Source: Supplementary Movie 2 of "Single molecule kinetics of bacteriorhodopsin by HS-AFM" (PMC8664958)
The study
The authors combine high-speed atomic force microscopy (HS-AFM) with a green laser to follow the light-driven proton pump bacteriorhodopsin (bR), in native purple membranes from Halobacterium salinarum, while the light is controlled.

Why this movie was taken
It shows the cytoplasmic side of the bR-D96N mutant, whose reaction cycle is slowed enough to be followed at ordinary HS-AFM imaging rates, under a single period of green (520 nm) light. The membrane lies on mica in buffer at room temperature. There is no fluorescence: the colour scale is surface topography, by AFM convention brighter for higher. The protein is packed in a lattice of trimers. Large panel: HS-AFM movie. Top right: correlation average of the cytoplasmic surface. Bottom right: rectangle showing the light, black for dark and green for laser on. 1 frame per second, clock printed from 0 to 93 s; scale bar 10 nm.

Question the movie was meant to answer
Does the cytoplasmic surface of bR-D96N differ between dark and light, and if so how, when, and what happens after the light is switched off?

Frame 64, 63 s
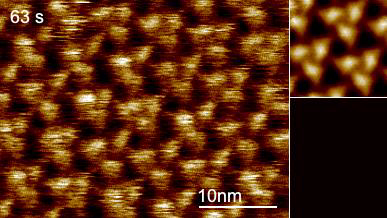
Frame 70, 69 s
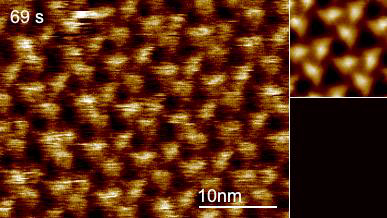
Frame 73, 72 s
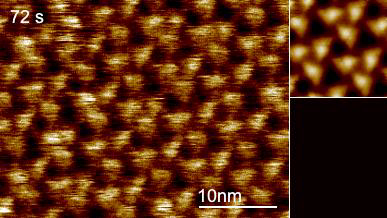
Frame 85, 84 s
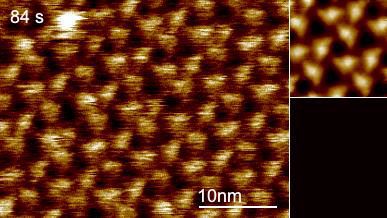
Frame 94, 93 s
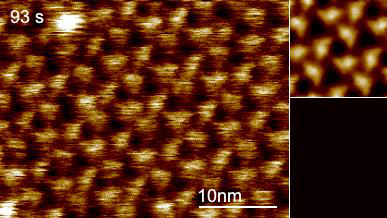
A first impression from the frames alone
The slowest pumps ring one persistent deep gap, so late closure may be organised by trimer rather than by triad. Seen: after most of the membrane has recovered (about 69-87 s), one gap left of centre stays unusually deep, and the two named triads that border it are among the last to separate. Inference: each light-induced triad draws its members from three trimers. If the gap is a trimer centre, the monomers around it are the members of one trimer that have not yet swung back. The notes treat these as separate late triads. A shared slow trimer would point to a common local cause, such as a bound lipid, substrate contact or coupling within the trimer. Chance is still possible with one site.

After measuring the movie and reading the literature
Deep gap is not a slow trimer
After the light goes off one gap in the protein lattice does stay unusually deep, but it lies between trimers, the three pumps nearest it belong to three different trimers, and in none of the 17 complete trimers measured did all three pumps close late.

Two limits first. This patch was lit once, so whether the same site is slow every time cannot be tested here. Nothing in the data shows lipid, substrate or structure, so the cause of late closing is untested.

Bacteriorhodopsin sits in trimers, but when light opens the pumps their loops swing outward and gather in threes (triads) drawn from three trimers. The first reader saw one gap stay deep after light-off and asked whether it was the centre of a slow trimer.

The gap is real. In the average of frames 70-88 it is the deepest of 45, and the single deepest in 10 of 19 frames, though unremarkable earlier. A second gap leads in 7 of 19. Two of three members of each named triad are late, but so are others: 16 of 67 protomers close at 35 s or later.

It is not a trimer centre. In two movies, all loops turn outward and counter-clockwise about one kind of gap, as the paper says of the trimer, and clockwise about the kind the deep gap belongs to. This rests on geometry, without a structural overlay. The three pumps nearest the gap come from three trimers and close at 1, 35 and at least 43 s. The true trimer centre bordering both triads also has two late members, which speaks for the reader's idea, but its third closed at 1 s.

Across the field, 0 of 17 complete trimers have all members late; chance expects under one, so this count alone is weak. The correlation test is stronger: -0.18 within trimers, noise 0.14, with 88% power for a planted share of 0.5 but only 52% for 0.3. Gap depth follows how many bordering loops are open.

Movie 3, another area, gave five light periods. Trimer correlation is 0.04 by closing time and 0.09 (p=0.07) by open fraction; a share of 0.2 would have shown, 0.1 might not. Closing times do not repeat between cycles (-0.02), apart from a borderline 0.075 on one measure.

Coupling within triads is a live alternative: +0.28 to +0.46 in the main movie and +0.14 to +0.18 by open fraction in movie 3. But it vanishes there by closing time and on pixels neighbours do not share, so I do not claim it.

The paper already reports uneven closing up to about 40 s (Fig. 1e, Supplementary Fig. 2). A correct sighting, then, with an interpretation that fails: slow single pumps that happen to lie side by side, the chance part being inference.

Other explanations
1. Slow trimer, about 3%. For: the trimer centre bordering both triads, P(1,2), has two late members (35 and >=43 s). Movie 3 open-fraction correlation is +0.09 (p=0.07), positive in 4 of 5 cycles; 1 of 60 trimer-cycles has all three late (0.49 expected). Against: P(1,2)'s third member closes at 1 s; P(1,2) ranks about 14th of 45 in depth and is never deepest in frames 70-88; 0 of 17 trimers all late; movie 3 closing-time correlation 0.04 (null sd 0.065), where a planted share of 0.2 never gave so low a value in 40 trials but 0.1 did in 30%.
2. Weak coupling within triads, about 28% as an added contribution. For: main movie closing time +0.28 (p=0.02), open fraction +0.46 (p=0.0015), outer pixels +0.32 (p=0.01); two or more late in 7 of 17 triads at >=25 s (3.9 expected, p=0.017); movie 3 open fraction +0.14 to +0.18 (p=0.01, 0.003). Against: 4 of 17 at >=35 s (p=0.14); movie 3 closing time 0.03 and outer pixels -0.03; 7 of 70 triad-cycles against 7.5 expected; tip overlap of neighbouring peaks can create part of it.
3. Fixed local cause (defect, lipid, mica), about 5%. For: movie 3 outer-pixel open fraction repeats at 0.075 (p=0.047); one inter-trimer site shows the largest depth change in 2 of 5 cycles; trimer-gap depth repeats at 0.28, but a shared dark reference inflates that. Against: closing times repeat at -0.02 (null sd 0.04), where planted 0.2 gives 0.18; trimer means -0.11.
4. Tip, contrast or drift artefact, about 4%. Against: mid-ranked before light, frames registered, Q gaps elsewhere unaffected.

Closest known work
Nearest opened: PMC8664958 (the source). Same: same movie, closing times that differ between single protomers up to about 40 s, and the trefoil as proposed interacting unit in wild type. Differs: no spatial correlation of closing times. What is left as new is only a negative: no detectable trimer organisation in 17 complete trimers here and 60 trimer-cycles in movie 3.
PMC9278134 (passages opened): simulations of lipids that hold the trimer together and coordinate monomer motion; a possible basis for trimer coupling, no single-molecule closing data.
PMC10077026 (passages opened): HS-AFM resolution review that only cites bR work.
Leads not opened: Shibata et al. 2010 and 2011, D96N HS-AFM, which I recall from memory as reporting cooperative decay within trefoils; not found in six searches of the open literature. The peer review file says most of the D96N results were obtained earlier by that group.

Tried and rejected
P(1,2) as the reader's gap: a trimer centre bordering both triads, but not the deep one, and one member closed at 1 s. Outer-only pixels: trimer result unchanged, triad result weaker. Step fit with free closed level: trimer result unchanged (-0.18), triad falls to +0.21 (p=0.065). Slowest trimer per movie 3 cycle: no cycle exceeds chance (p 0.09-0.66). Movie 3 Q-neighbour correlation of +0.12 (p=0.03 on one of six measures) was not pursued: one hit among many tests, absent in the main movie. Trimer-gap depth repeat of 0.28: shared dark reference. White circle in Fig. 1e: too coarse to place the trimer. None of the p values is corrected for the number of tests.

